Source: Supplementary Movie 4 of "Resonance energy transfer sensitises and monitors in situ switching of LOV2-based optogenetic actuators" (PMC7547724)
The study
The authors build proteins controlled by the blue-light sensor domain LOV2, fuse them to different fluorescent proteins, and test in living cells how the fused tag and its distance from LOV2 affect the response to light.

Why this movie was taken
It is one of six example movies, one per construct. Cultured rat hippocampal neurons (from newborn pups) were infected with AAV carrying mTq2-spacer-optoNES under the neuron-specific synapsin promoter. The construct joins the cyan fluorescent protein mTurquoise2, a 24-amino-acid spacer containing three nuclear localisation signals, and LOV2 with a nuclear export signal built into its light-regulated helix. Single greyscale panel: brightness should report where the tagged construct is and how much is there. Blue light (438 nm in the paper's imaging) both excites mTurquoise2 and activates LOV2. Example imaging used a 40x objective, about 0.30 µm per pixel if the movie was not rescaled. No clock or scale bar is visible in the frames seen; the frame interval for this movie is not known.

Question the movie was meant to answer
How is the construct distributed within the neurons during blue-light exposure, and does this change over time?

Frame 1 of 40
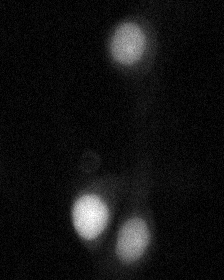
These hippocampal neurons concentrate mTq2-spacer-optoNES in their nuclei, which shine about three to four times brighter than the cytoplasm beside them. Three oval nuclei are filled fairly evenly, while the surrounding somata and what are probably the bases of dendrites show only a faint haze, some of it likely out-of-focus light. This is the distribution expected near the dark state: the spacer's three nuclear localisation signals recruit importins, which carry the protein through the nuclear pores, while folded LOV2 keeps the export signal masked in its Jα helix.

From other work, blue light makes LOV2's flavin bond to a nearby cysteine, and the Jα helix loosens. The exposed export signal can then bind CRM1 and RanGTP and leave the nucleus. Import continues, so location reflects a balance between the two routes, and LOV2 refolds in the dark. The light that excites mTurquoise2 also activates LOV2, so imaging is itself the stimulus, and the movie asks whether this tag and spacer still let light tip the balance toward the cytoplasm.

The nuclei differ in brightness, probably because the neurons received different AAV doses, so each cell is best judged by its own nucleus-to-cytoplasm ratio. A very faint body above the brightest neuron is only about half as wide as a nucleus and already looks ring-like, so it is probably not a neuron's nucleus and could be a cell fragment or an out-of-focus cell. One frame cannot yet show export.

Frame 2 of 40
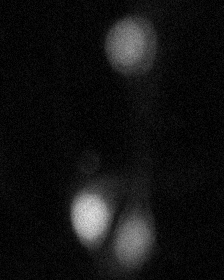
The neurons have begun exporting mTq2-spacer-optoNES, so light is already shifting the balance between import and export. All three main nuclei dim while the cytoplasm around them brightens. In the upper neuron this reveals a soma extending mostly to one side of the nucleus, and the lower right neuron now shows signal tapering toward what is probably a dendrite base. Photobleaching or a focus shift could dim the nuclei, but bleaching would not brighten the cytoplasm, and focus alone would not readily explain both changes.

In other work, LOV2 switches within milliseconds or less, whereas passage through nuclear pores takes seconds to minutes, so CRM1-driven export probably sets the pace here. Every nucleus still exceeds its cytoplasm, as expected early on or if import keeps returning protein.

The brightest neuron remains the most nuclear. Its larger protein load may be straining the export machinery, though one interval cannot establish that.

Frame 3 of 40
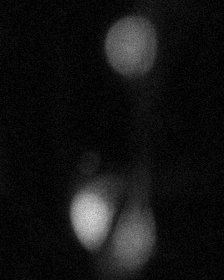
Export is still outpacing import, and the neurons are moving toward an even distribution at different rates. In the upper neuron the nucleus has dimmed and the side cytoplasm brightened until the nuclear border blurs, although the nucleus is still about one and a half times as bright as the cytoplasm beside it. The lower right neuron is close behind, its nucleus blending into a brighter soma, and the base of the tapering process, probably a dendrite, gains signal. Released protein is likely diffusing there from the soma, since a soluble protein needs no motor transport over this distance.

The brightest neuron is also exporting, with a dimmer nucleus and brighter cytoplasm at both ends, but its nucleus still stands out clearly at nearly twice its cytoplasm. This lag fits the idea of limited CRM1 or RanGTP capacity, though stronger import or a different cell geometry could also explain it.

No cell is even yet, but cytoplasm above and below a nucleus probably adds to its apparent signal, so true nuclear loss may be further along than it looks.

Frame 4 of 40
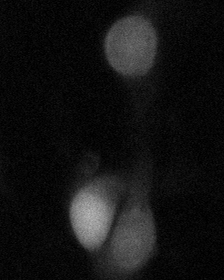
Export continues, and the two dimmer neurons are approaching an even distribution of mTq2-spacer-optoNES. Their nuclei still exceed the neighbouring cytoplasm by roughly 15 to 25%, but nucleus and soma are becoming hard to tell apart, and the lower right neuron has lost most of the brighter core it had. Their nuclear regions dim while the somata hold. The whole field is also several per cent dimmer than in the previous frame, a change in light level that probably hides a further cytoplasmic gain and makes the nuclear drop look larger. It cannot erase a nuclear border by itself.

The brightest neuron is catching up. Its nucleus has dimmed clearly while the cytoplasm beside and above it has brightened, softening the nuclear edge. It is still transporting protein steadily, so if its large load strains CRM1 or RanGTP, this slows the shift rather than blocking it.

No nucleus is yet darker than its cytoplasm, so import by the three localisation signals may still be opposing export.

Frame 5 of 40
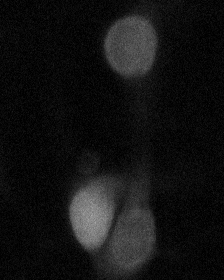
The two dimmer neurons now appear to be passing the even point, with export beginning to empty the nucleus below the level of the cytoplasm. In the lower right neuron a slightly darker oval has emerged inside a brighter rim, clearest along its outer side and base, and the upper neuron shows a fainter version. Uniform bleaching would dim nucleus and cytoplasm together and could not reverse their contrast. CRM1-driven export therefore probably outcompetes import by the three localisation signals even at equal concentrations. The contrast is still weak, partly because cytoplasm above and below the nucleus likely adds signal.

The brightest neuron keeps lowering its nuclear signal while the cytoplasm above it holds or gains slightly, so the nuclear edge on that side is blurring. It remains nuclear-dominant, following the same course with a delay. That still fits a load-limited export rate, but does not exclude stronger import in this cell.

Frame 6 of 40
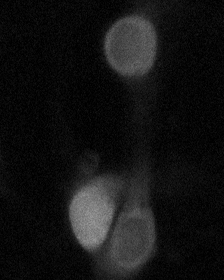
The two dimmer neurons are now clearly pumping mTq2-spacer-optoNES out of their nuclei against its concentration gradient, confirming the tentative reversal in the last note. In the lower right neuron a darker oval nucleus sits inside a continuous brighter rim of cytoplasm, and in both cells the nucleus is about 15% dimmer than that rim. In the upper neuron the darker nucleus lies off-centre, with the thicker cytoplasm on the side where the soma first appeared. Passive leakage through the pores could only even out the protein, so this depletion points to directional export, presumably by CRM1 and powered by the RanGTP gradient. The nuclei are not empty, probably because import continues and out-of-focus cytoplasm adds signal.

The brightest neuron remains nuclear-dominant, but the excess of its nucleus over its cytoplasm has halved to about 15%, so it is nearing the even point one stage behind. The whole field is brighter in this frame, so the steady look of its nucleus hides continued loss, and much of the brightening in the somata is not new protein.

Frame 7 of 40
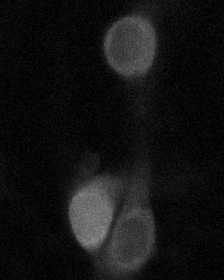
The two dimmer neurons are still driving mTq2-spacer-optoNES out of their nuclei, so import and export have not yet come into balance. Both nuclei darken more than their cytoplasmic rims, ending about a quarter dimmer than the rims, which sharpens the nuclear outline. The step is smaller than the early ones, as expected when export has less nuclear substrate to work on and the three localisation signals return more protein from a fuller cytoplasm. The rims fall slightly only because the whole field is dimmer than in the last frame, a change in light level and not a loss of protein.

The brightest neuron has reached about the even point. Its nucleus dims more than the cytoplasm around it, and its lower edge now looks slightly brighter than the nuclear interior, perhaps the first thin cytoplasmic rim. It therefore continues on the same course about two frames behind the others, which fits an export pathway slowed by a larger load, though stronger import is not excluded.

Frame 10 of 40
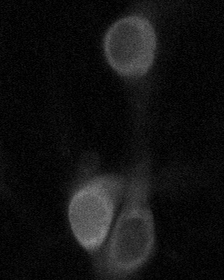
The brightest neuron has now passed the even point too, so all three cells export mTq2-spacer-optoNES against its gradient. Cytoplasm at the base of its nucleus brightens relative to the interior first, followed by the upper margin and then the side facing its neighbour, until a thin, incomplete rim surrounds a slightly darker nucleus. This supports my tentative reading of the lower edge as cytoplasm, and means the bright oval I treated as nucleus included a thin perinuclear shell. The soma extension above is still dimmer than the nucleus, probably because it is thinner or partly out of focus.

This neuron reversed around frames 7 to 8, some two to three frames after the others. A saturable CRM1/RanGTP pathway could produce that delay without blocking export, but stronger import remains possible.

The dimmer neurons keep depleting their nuclei in shrinking steps, the lower right one more deeply, to about 60% of its rim against 70% in the upper cell. Their rims hold, so export and import are probably approaching balance there.

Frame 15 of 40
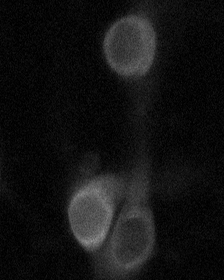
The brightest neuron is still exporting mTq2-spacer-optoNES, but slowly, while the two dimmer neurons have nearly reached a steady state. In the brightest cell the nucleus falls from about 82% to just over 70% of its cytoplasmic rim, which holds, so the nuclear border becomes sharper, especially along the upper margin and base. This confirms the reversal reported in the last note.

In the dimmer neurons, nuclear depletion and rim brightness change little more than the frame-to-frame flicker. Such a plateau probably reflects a dynamic balance rather than halted transport: CRM1 exports lit protein while the three localisation signals keep returning it. LOV2 molecules that have relaxed and not yet been re-excited would also favour retention.

The process above the lower right neuron is still gaining signal after the somata have levelled off, probably because released protein takes longer to diffuse along a neurite than to fill the soma. The brightest neuron is now close to the upper neuron's level of depletion, so its lag looks mainly like a slower rate; the lower right nucleus remains the darkest relative to its rim.

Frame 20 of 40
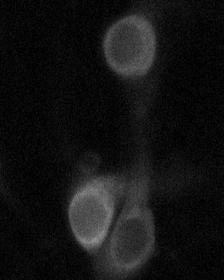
The brightest neuron completes its approach to the plateau, where the two dimmer neurons already sit. Its nucleus slips only slightly, from about 72% to 69% of its rim, so the nuclear border is now crisp around most of its circumference. That matches the upper neuron within the precision of the measurement, so the cell with the largest protein load has reached a similar balance after a delay. This favours a difference in rate, as a saturable CRM1/RanGTP pathway would give, over a block to export or a lasting difference in import. The lower right nucleus is depleted further than both, although it began about as bright as the upper one, so final depth does not simply follow protein load; cytoplasm over the nucleus may also differ between cells.

In the dimmer neurons the balance is steady, with shared flicker but no net transport. Their nuclei keep a clear residual signal, probably from ongoing import plus overlying cytoplasm. The process above the lower right neuron is still filling, but more slowly.

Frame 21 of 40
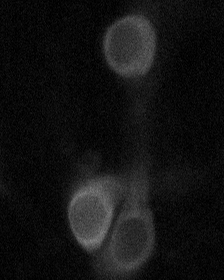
All three neurons keep mTq2-spacer-optoNES depleted from their nuclei, with no net transport over this single interval. Nucleus and cytoplasm dim together by about 10% in each cell, as does the haze in the process rising from the lower right neuron. A shared loss of this size in one step, with every nucleus-to-rim ratio unchanged, points to a change in light level: export would lower the nucleus relative to its rim, renewed import would do the opposite, and bleaching should accumulate gradually.

The brightest neuron and the upper neuron have about the same depletion, and the lower right neuron the deepest. No nucleus is refilling, which implies that enough LOV2 remains lit for CRM1 export to keep offsetting import by the three localisation signals.

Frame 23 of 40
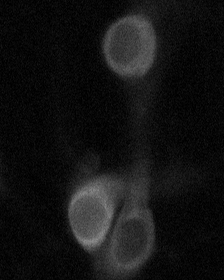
The three neurons hold mTq2-spacer-optoNES in the same light-driven balance, with no net transport. Each nucleus stays darker than its cytoplasm by the same proportion as before, including in the brightest neuron. Because the gradients persist instead of running down, CRM1 export is probably still working continuously against import by the three localisation signals.

The somata and the process rising from the lower right neuron all brighten again by a similar proportion, back to about their level at frame 20. The loss in the last note was therefore a dip in light level and not destroyed fluorophore, which would not return, and the process being easier to follow here is no sign of a fresh surge of protein into it.

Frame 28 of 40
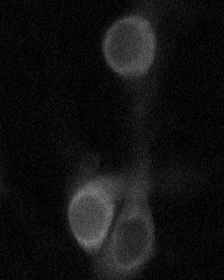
The three neurons keep mTq2-spacer-optoNES at the same nuclear-to-cytoplasmic balance while the overall light level wanders. Over these five frames all cells first brighten together, most around frame 25, and then dim together by about 10 to 15%, with the nuclear borders in place and each nucleus-to-rim ratio unchanged. A rise followed by a fall is flicker in illumination or detection, since bleaching of mTurquoise2 could only lower the signal. The process above the lower right neuron keeps its brightness relative to the somata, so it is not losing protein.

The brightest neuron's nucleus stays about as depleted as the upper neuron's, and its contrast with the rim no longer deepens. Having started later and then stopped at a similar ratio, it behaves as a cell with slower export and not as one held at a different final balance. The lower right nucleus remains the most depleted, possibly because less cytoplasm overlies it or because its import is weaker.

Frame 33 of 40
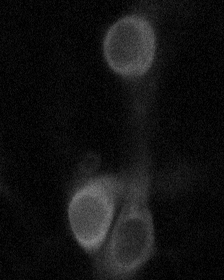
The three neurons hold their light-driven balance: every nucleus stays darker than its cytoplasm, and no nucleus-to-rim contrast changes beyond the flicker between frames. The signal dips at frame 29 and is back near its usual plateau level from frame 30, in all cells together, so mTurquoise2 has lost little to bleaching and the protein present is being retained.

The brightest neuron keeps about the same depletion as the upper neuron, and the lower right neuron keeps the deepest, with no resumed drift in any of them. The cells also keep their outlines: the upper neuron's nucleus and the broad cytoplasm on its thicker side do not change in width. A stable ratio in cells that also keep their shape is what a maintained export-import balance predicts.

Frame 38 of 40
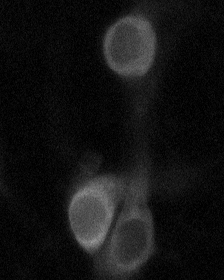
The three neurons stay in the same light-driven balance, with mTq2-spacer-optoNES still depleted from every nucleus and no net transport beyond the flicker. Nucleus and rim brighten together by about 15% in all three cells in the last frame compared with the one before. Renewed import would raise the nucleus at the rim's expense, and new synthesis is unlikely to show in one frame or in every cell at once, so a change in light level is the likely cause. The ratios do not follow these swings, so the balance tolerates them over single frames.

By now the balance has lasted for some twenty frames without nuclei refilling, so the RanGTP gradient that powers export is presumably still intact and enough LOV2 remains lit. The brightest and upper neurons keep similar depletion and the lower right neuron the deepest.

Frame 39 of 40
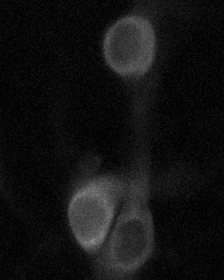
The three neurons keep mTq2-spacer-optoNES in the same light-driven balance, with no net transport over this interval. Nucleus and cytoplasm dim together by about 10 to 12% in all three cells. The brightening in the last note has therefore reversed in one frame, which supports a change in light level over renewed import or synthesis. A single-frame drop of this kind also says little about bleaching, which should accumulate gradually.

Every nucleus stays darker than its rim, so CRM1 export is probably still offsetting import by the three localisation signals. In the brightest neuron the cytoplasm remains bright at the base of the nucleus, where the rim first appeared. That probably reflects thicker or better-focused cytoplasm there, since a soluble protein has no obvious reason to accumulate at one end.

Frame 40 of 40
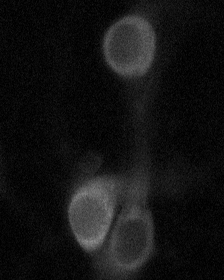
The three neurons end the movie in the same light-driven balance, with mTq2-spacer-optoNES depleted from every nucleus and no net transport over this last interval. All three cells brighten slightly together, with the relative brightness of nucleus, rim and base unchanged, so this is again a change in light level.

Over the whole movie, the construct moved from strongly nuclear, with nuclei three to four times brighter than the adjoining cytoplasm, to cytoplasm-dominant, with nuclei at roughly 55 to 70% of it. The shift was fastest in the first frames and then held. This tag and spacer therefore still let lit LOV2 tip the balance toward export, presumably through CRM1, though import probably continues. The brightest neuron reversed two to three frames later but ended at about the same ratio as the upper neuron, so limited export capacity slowing a large load is a reasonable explanation; stronger import is less likely but not excluded. The process above the lower right neuron roughly doubled its signal, which suggests that some released protein spread into neurites. Without a dark period, the movie cannot show whether the protein would return to the nucleus.

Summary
These hippocampal neurons hold mTq2-spacer-optoNES where nuclear import and export balance, and blue light shifts that balance. In frame 1 the nuclei are three to four times brighter than the adjoining cytoplasm, as expected when importins act on the three localisation signals and folded LOV2 masks the export signal. From other work, light loosens LOV2's Jα helix, so CRM1 and RanGTP can carry the protein out (PMC4748110).

Export shows by frame 2. The two dimmer neurons are nearly even by frame 4, cross at about frame 5, and have nuclei clearly darker than their cytoplasm by frame 6. Diffusion alone could not produce this reversal, so export is probably active. The brightest neuron crosses at about frames 7–8 and levels off by about frame 20. The dimmer two are near plateau by frame 15. All three then hold through frame 40, with nuclei at about 69% (brightest and upper) and 57% (lower right) of their brighter cytoplasm. All cells flicker together by about 10–15% between frames without any change in these ratios, which fits a varying light level; summed signal falls by less than about a tenth, so bleaching is slight. The frame interval is unknown, so these times cannot be converted to minutes.

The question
The construct starts strongly nuclear and becomes cytoplasm-dominant during blue-light exposure, then stays so. Frame 1 shows the nuclear start, frames 2–5 the fast shift, frames 5–10 the reversal in all three neurons, and frames 20–40 the stable end state. The movie answers clearly that the distribution changes, and in which direction. It answers only partly how far and how fast: out-of-focus cytoplasm probably hides some nuclear depletion, no time scale is available, and there are only three clear cells. It has no dark period or light-insensitive control, so it does not test reversibility or prove that LOV2 and CRM1 cause the export. In HEK cells, a related LOV2 export tag returned to the nucleus within about 15 minutes of darkness, and a version with the unmodified Jα helix was not exported (PMC4748110).

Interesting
1. The brightest neuron reverses two to three frames late yet ends at about the same ratio as the upper neuron, so load seems linked to rate and not to final depth. In two of the study's companion movies (YPET-spacer and mScarlet-spacer) the brightest neuron also reverses last, although the order among the other cells is not strict. Heavy expression may strain CRM1 or RanGTP; elsewhere, a chromatin-anchored LOV2 export tag could sequester CRM1 (PMC4748110). Confidence is moderate for slower reversal, low for its cause. Test by plotting export rate and final ratio against expression in many neurons, using confocal imaging, with and without extra CRM1.

2. The somata fill within about six to ten frames, but the process above the lower right neuron keeps gaining until about frame 20, roughly doubling its signal. Summed over the field, the nuclear loss is nearly matched by protein spread through the larger soma, so neurites probably take a modest share, arriving later by diffusion. Confidence is moderate for filling, low for the share. Test with volumetric imaging, a light-insensitive LOV2 control and a neurite marker.

3. The nuclei keep a residual signal at plateau, and the upper and lower right neurons, equally bright at the start, settle at different ratios. Continuing import that differs between cells could explain both, as could different amounts of overlying cytoplasm. Confidence is low to moderate. Test by photobleaching the cytoplasm and watching whether nuclear signal falls, or by adding leptomycin B during light: nuclei should refill if cycling continues.

